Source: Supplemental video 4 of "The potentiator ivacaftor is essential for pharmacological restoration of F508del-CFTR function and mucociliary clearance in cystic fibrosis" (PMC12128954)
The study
The authors grow nasal epithelial cells from cystic fibrosis patients homozygous for F508del-CFTR at air-liquid interface in PneumaCult medium. They compare vehicle, elexacaftor/tezacaftor, and the same pair plus ivacaftor for effects on CFTR chloride secretion, mucus properties and mucociliary transport.

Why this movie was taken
It belongs to the set of bead-tracking movies (Videos 4-6) used to measure mucociliary transport. The printed label DMSO marks this as the vehicle control. Cultures were washed, 2 µm fluorescent polystyrene beads were added on the apical surface, and imaging was done about 3 days after treatment without further washing. Wide-field fluorescence, 2.5x air objective, one image per second for 1 min; the printed 'T = 1 min' is the same in the first and last frames and seems to give the total duration. Single panel, scale bar 500 µm. Beads were tracked with TrackMate in FIJI; the magenta circles are presumably detected beads and the coloured lines their tracks (not stated). The paper does not identify the grey diagonal band.

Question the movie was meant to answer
How, if at all, do beads on the surface of a vehicle-treated culture move over one minute, and where?

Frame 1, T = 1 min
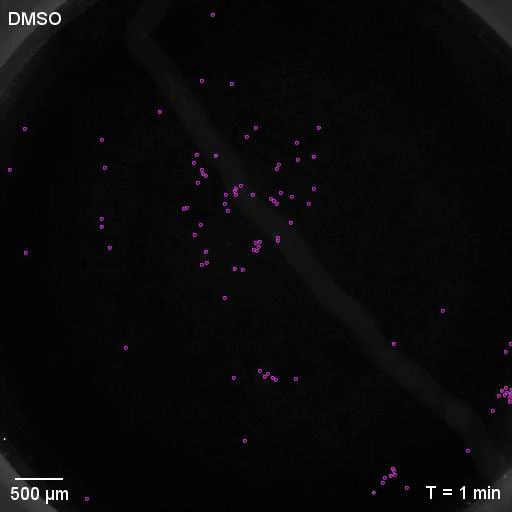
This is a nasal epithelium rebuilt on a culture insert, whose rim shows at the corners. In air-liquid interface cultures like this, ciliated cells beat in a thin periciliary liquid and push the mucus above it, while secretory cells supply the mucins. Chloride and bicarbonate leaving through CFTR draw water and help mucins unfold, so the gel stays loose enough to be carried. F508del-CFTR misfolds and mostly fails to reach the apical membrane. From other CF cultures, the expected result is a shallow surface liquid and sticky mucus that hampers the cilia (PMC9569604). With vehicle alone, nothing corrects that defect, so this culture sets the untreated baseline.

The 2 µm beads cannot move themselves, so they report whether the surface layer is carried. The detected beads are scattered unevenly, dense near the centre, with a few tight groups toward the insert edge. That could reflect how they were deposited, trapping in mucus or earlier transport over the three unwashed days. No tracks have built up yet, so this frame cannot separate stuck beads from moving ones. The faint diagonal band, roughly 250-280 µm wide and reaching the insert wall, might be a mucus strand, a fold in the culture, or a fibre or scratch out of focus; it is unidentified. Coordinated paths would indicate ciliary transport; beads staying put would suggest immobile mucus or ineffective beating.

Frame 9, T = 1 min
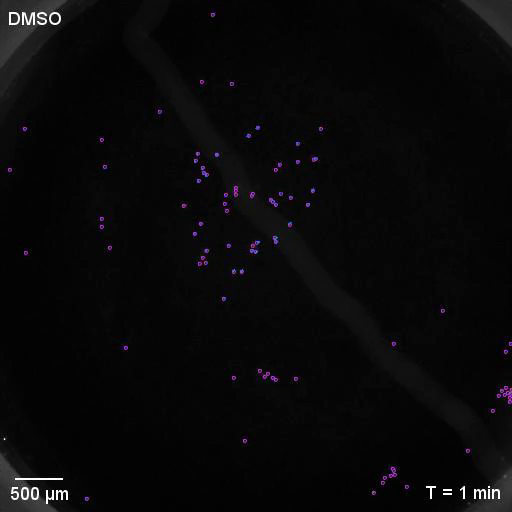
Part of this epithelium is still moving its surface layer, so the untreated baseline is not simply stalled. Around the central region the beads circulate slowly together: those on one flank rise, those at the top cross over, those on the opposite flank descend, and those below drift down and slightly back, making a clockwise swirl whose moving beads already span about 1.5 by 1.8 mm. The faster beads shift roughly 15-30 µm in eight seconds, if each frame is one second, so about 2-4 µm/s. That is very slow beside the roughly 200 µm/s reported at the edge of well-moving bronchial cultures (PMC5799192).

The swirl probably comes from a domain of ciliated cells whose beats are ordered in a circle. In other bronchial cultures such domains drive swirls in either direction, and cilia density, rather than the shape of the chamber, sets their size (PMC5799192). Beads outside it, including the groups toward the edge, hold position, which rules out stage drift and suggests tethered mucus or sparse, uncoordinated cilia there. The diagonal band stays still while beads move across its edges, so a freely carried mucus strand is now less likely; a fold or anchored material fits better.

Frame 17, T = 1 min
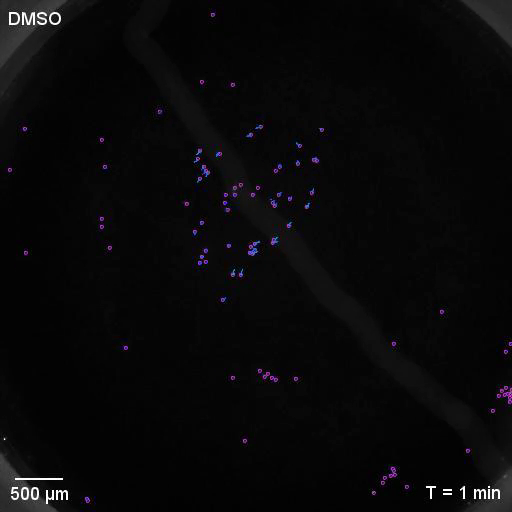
The ciliated cells probably keep driving the central surface layer steadily: the same clockwise swirl continues, and the bead tracks lengthen in consistent directions without visible pauses or reversals. Beads on the swirl's faster parts travel about 20-35 µm in eight seconds, again about 2.5-4 µm/s.

Transport varies within the swirl. Beads at its centre show little net travel (their small jumps are detection flicker), and those farther out move faster. On the flank where flow returns upward, the outermost bead rises about 30 µm, as fast as anything on the other side, but a tight group lower down gains only about 10 µm. A rotating, mechanically linked mucus layer would be slow at its centre, but the lagging group means it is not turning as a rigid disc; weaker beating or local tethering could add drag there. Beads outside still hold position, so the drive does not reach them effectively. Cilia are not visible, so a slow convective flow in the apical liquid remains possible.

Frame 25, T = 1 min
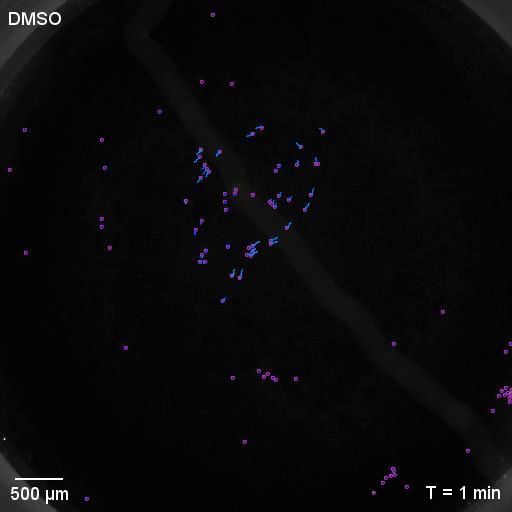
The ciliated cells, if they are the drivers, are still turning the central surface layer in the same direction. Beads on the faster flanks travel another 20-35 µm or so, again up to about 4 µm/s, so there is no sign of the mucus jamming or the drive fading.

The return flank now closes the upward side of the loop. Its outermost bead rises nearly 30 µm, at the same pace as the descending side, and two beads nearer the swirl creep up by about 20 µm, while a tight group just below gains roughly 10 µm or less. That patchiness fits local tethering or weaker beating in one pocket better than a complete gap in the drive.

Transport rises from almost nothing at the swirl's centre to about 3 µm/s by roughly 0.5 mm out and then stays near that value: beads about 1 mm out on the upper descending side still keep pace. Above the swirl, beads about 1.1 mm out hold position, but nothing lies in the half-millimetre gap between them and the moving ones, so the edge could be sharp or gradual. Speed that levels off suggests the layer shears rather than turning as one sheet. Convection is not excluded, because the beads' height above the cilia is unknown.

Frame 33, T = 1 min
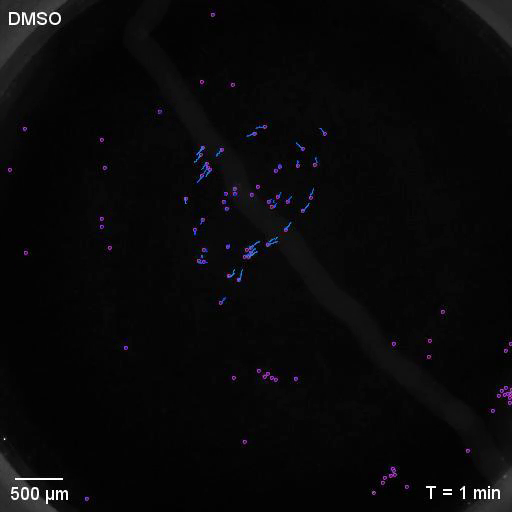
The central surface layer, probably driven by ciliated cells, keeps turning at an unchanged pace past the midpoint of the minute. Beads on the faster flanks advance another 20-35 µm, about 3 µm/s on average and 4 µm/s at most. Beads nearer the centre on the descending side move only about 10-20 µm, preserving the slow interior.

The new evidence is at the bottom of the swirl. One bead that had been descending now shifts sideways toward the return flank and leaves a hooked path, while its neighbour continues down. That fits material following a curved flow, although a single bead's turn could partly be detection error. On the return flank, the outermost bead again rises about 30 µm and two others about 15-20 µm, while the tight group lower down gains about 10 µm, so the drag stays confined to that pocket.

Beads outside still hold position within detection jitter, so the moving region has not visibly recruited its surroundings. This stable boundary fits a lasting local difference in tethering or ciliary drive, but a steady convective flow could also maintain it.

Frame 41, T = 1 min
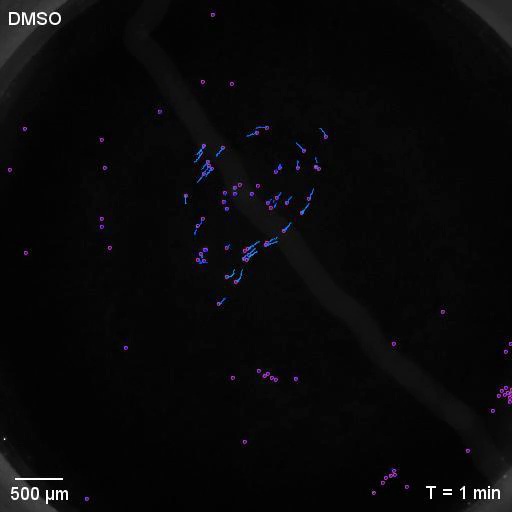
The ciliated cells, if they drive this flow, keep the central surface layer circulating without visible slowing. Beads on both flanks and at the top advance another 20-35 µm, about 2.5-4 µm/s as before.

Surface material below the swirl does turn toward the return flank. The hooked bead keeps moving sideways, and its neighbour, earlier still descending, now bends the same way. Two matching curves make detection error less likely.

Two beads on the return flank now rise about 30 µm each, matching the fast flank opposite, while one slightly nearer the centre gains only about 10 µm and the tight group below creeps about 10-20 µm. One of the fast risers appears to leap forward at the start, but its position merely flickers by about one spot width around a steady climb, so nothing shows mucus letting go of it. Transport here is uneven from place to place rather than jerky in time.

Beads outside still hold position within jitter, so the mobile region has not expanded. Neither ciliary drive nor convection can be excluded.

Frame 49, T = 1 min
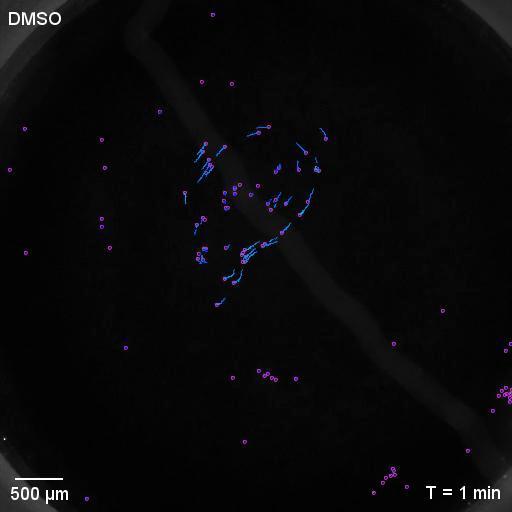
The epithelium keeps carrying its central surface layer at the same pace, consistent with sustained ciliary drive against steady mucus drag. Beads at the top and on both flanks advance another 20-35 µm, and inner descending beads only about 10-20 µm, so the slower interior persists.

The longer descending tracks now span roughly 150-180 µm, a mean near 3-3.5 µm/s. At that speed a bead 0.7 mm from the centre would need more than 20 minutes per turn, so the closed swirl is inferred from many short arcs.

Below the swirl, three beads now shift toward the return flank while still sinking slightly, and none has turned upward. That weakens my reading of a tight turn: some material may be leaving the loop or following a wider path. On the return flank, the outermost bead rises about 25 µm, two others about 15 µm each, and the tight group creeps about 10-20 µm, so drag remains patchy. Distant beads still show no sustained transport.

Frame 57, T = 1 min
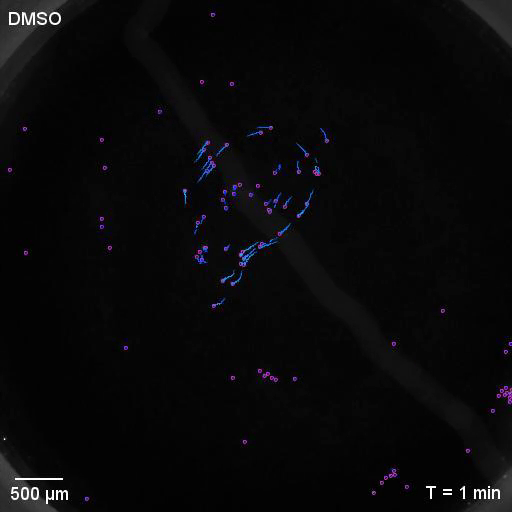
The ciliated cells, if they power the flow, sustain central transport almost to the end of the minute: beads at the top and on the faster flanks advance another 20-30 µm in eight seconds, roughly 2.5-4 µm/s. The mucus load has not visibly stalled them.

Below the swirl, three beads move another 15-35 µm toward the return flank and slightly downward, the outermost going farthest. None turns upward, so whether this stream rejoins the loop or leaves it remains unresolved. That outermost bead lies about 1.2 mm from the centre, whereas beads at a similar distance above stay put. The mobile area, roughly 1.5 by 1.9 mm, is therefore lopsided. Uneven cilia coverage or mucus tethering could set this shape.

On the return flank, the outermost bead rises about 30 µm and another about 20 µm, while the tight group keeps creeping by 10-20 µm, so it is slowed rather than fixed. Distant beads remain still. This untreated surface thus supports slow, local circulation, but convection remains possible.

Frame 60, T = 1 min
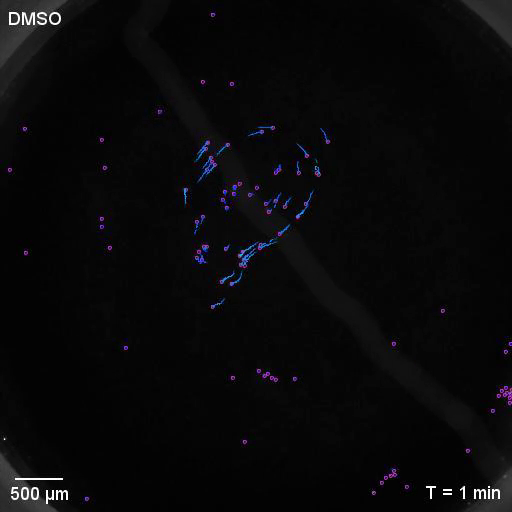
The central surface layer is still being carried in the closing seconds, with no change in the pattern. Most beads on the faster flanks, at the top and in the stream below the swirl advance about 10-20 µm in their earlier directions. That is close to the roughly 10 µm jitter of single positions, so whole-minute tracks give the better speed: 150-200 µm, or about 2.6-3.4 µm/s. The slow centre and the slow pocket low on the return flank persist, and no bead completes a turn, so the loop's closure below stays unresolved.

Over the minute, this vehicle-treated F508del epithelium shows slow, steady, local circulation while the sparser beads around it stay put. The simplest reading is that some ciliated cells still beat coordinately, while mucus tethering or missing or poorly coordinated cilia prevent transport elsewhere. The movie shows neither cilia nor CFTR function, so convection in the apical liquid and the effect of the missing chloride secretion cannot be judged here.

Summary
In airway epithelium, ciliated cells beat in thin liquid and push the mucus above it. Chloride secretion through CFTR helps keep that mucus loose. These F508del cells received vehicle only, so most CFTR should not reach the apical membrane.

The printed clock stays at 1 min, so times here assume one frame per second. Within about 8 s the central surface layer was already turning clockwise. It kept a steady pace to the end without stalling. Beads on the faster parts covered about 150-200 µm, near 3 µm/s, while those at the swirl's centre went almost nowhere. Speed levelled off at about 3 µm/s from roughly 0.5 mm outward. The moving region spanned roughly 1.5 by 1.9 mm and did not spread. Beads outside it only jittered in place. No bead finished a turn, so the swirl is pieced together from arcs. Coordinated cilia are the likeliest motor, with tethered mucus or missing or poorly coordinated cilia elsewhere, but the movie shows neither directly.

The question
Beads on this vehicle-treated culture move slowly together in a central clockwise swirl, at about 3 µm/s. Beads outside it, including the edge groups, stay put. The first frame carries no tracks, short ones are visible by about 8 s, and the final frame gives the clearest map.

The movie answers where and how beads move clearly for this field and minute. It answers only partly what that says about mucociliary transport. Cilia and bead height are not visible and convection is not excluded. In the companion movies, beads also circle near the centre, in the opposite direction: at up to about 2 µm/s with elexacaftor/tezacaftor, and at up to about 27 µm/s when ivacaftor is added. That fits better CFTR function speeding transport, but with one culture of each shown here, it is not proof.

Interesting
1. The swirl is lopsided and stable, which could reflect a patch of ciliated cells with circularly aligned beating, as mapped in other bronchial cultures (PMC5799192). The motion is certain, the cause moderately likely. Bead-free gaps of about 0.5 mm separate moving from still beads, so the edge is poorly resolved. The moving area in the triple-treated companion is about as wide, and a few beads outside it are also still. The extent may therefore depend more on how cilia are arranged than on CFTR, with low confidence. Denser beads, high-speed ciliary imaging and reversibly stopping the cilia would test this.

2. Speed here levels off about 0.5 mm from the centre, whereas in the triple-treated companion it keeps rising to about 1 mm, closer to a sheet turning together. The untreated layer may shear or be dragged locally. Its return flank also varies: the outermost bead rises about 170 µm over the minute, but a tight group lower down gains only about 45-90 µm. Local mucus tethering or weak beating is plausible, with low confidence. Mucin staining, and retracking after a mucolytic, would test it.

3. Beads move across the diagonal band's edges without obvious deflection while it stays still. It may be a fold, or a fibre or scratch outside the moving layer, rather than carried mucus; I am fairly unsure. Optical sections with mucin and membrane stains would place it.

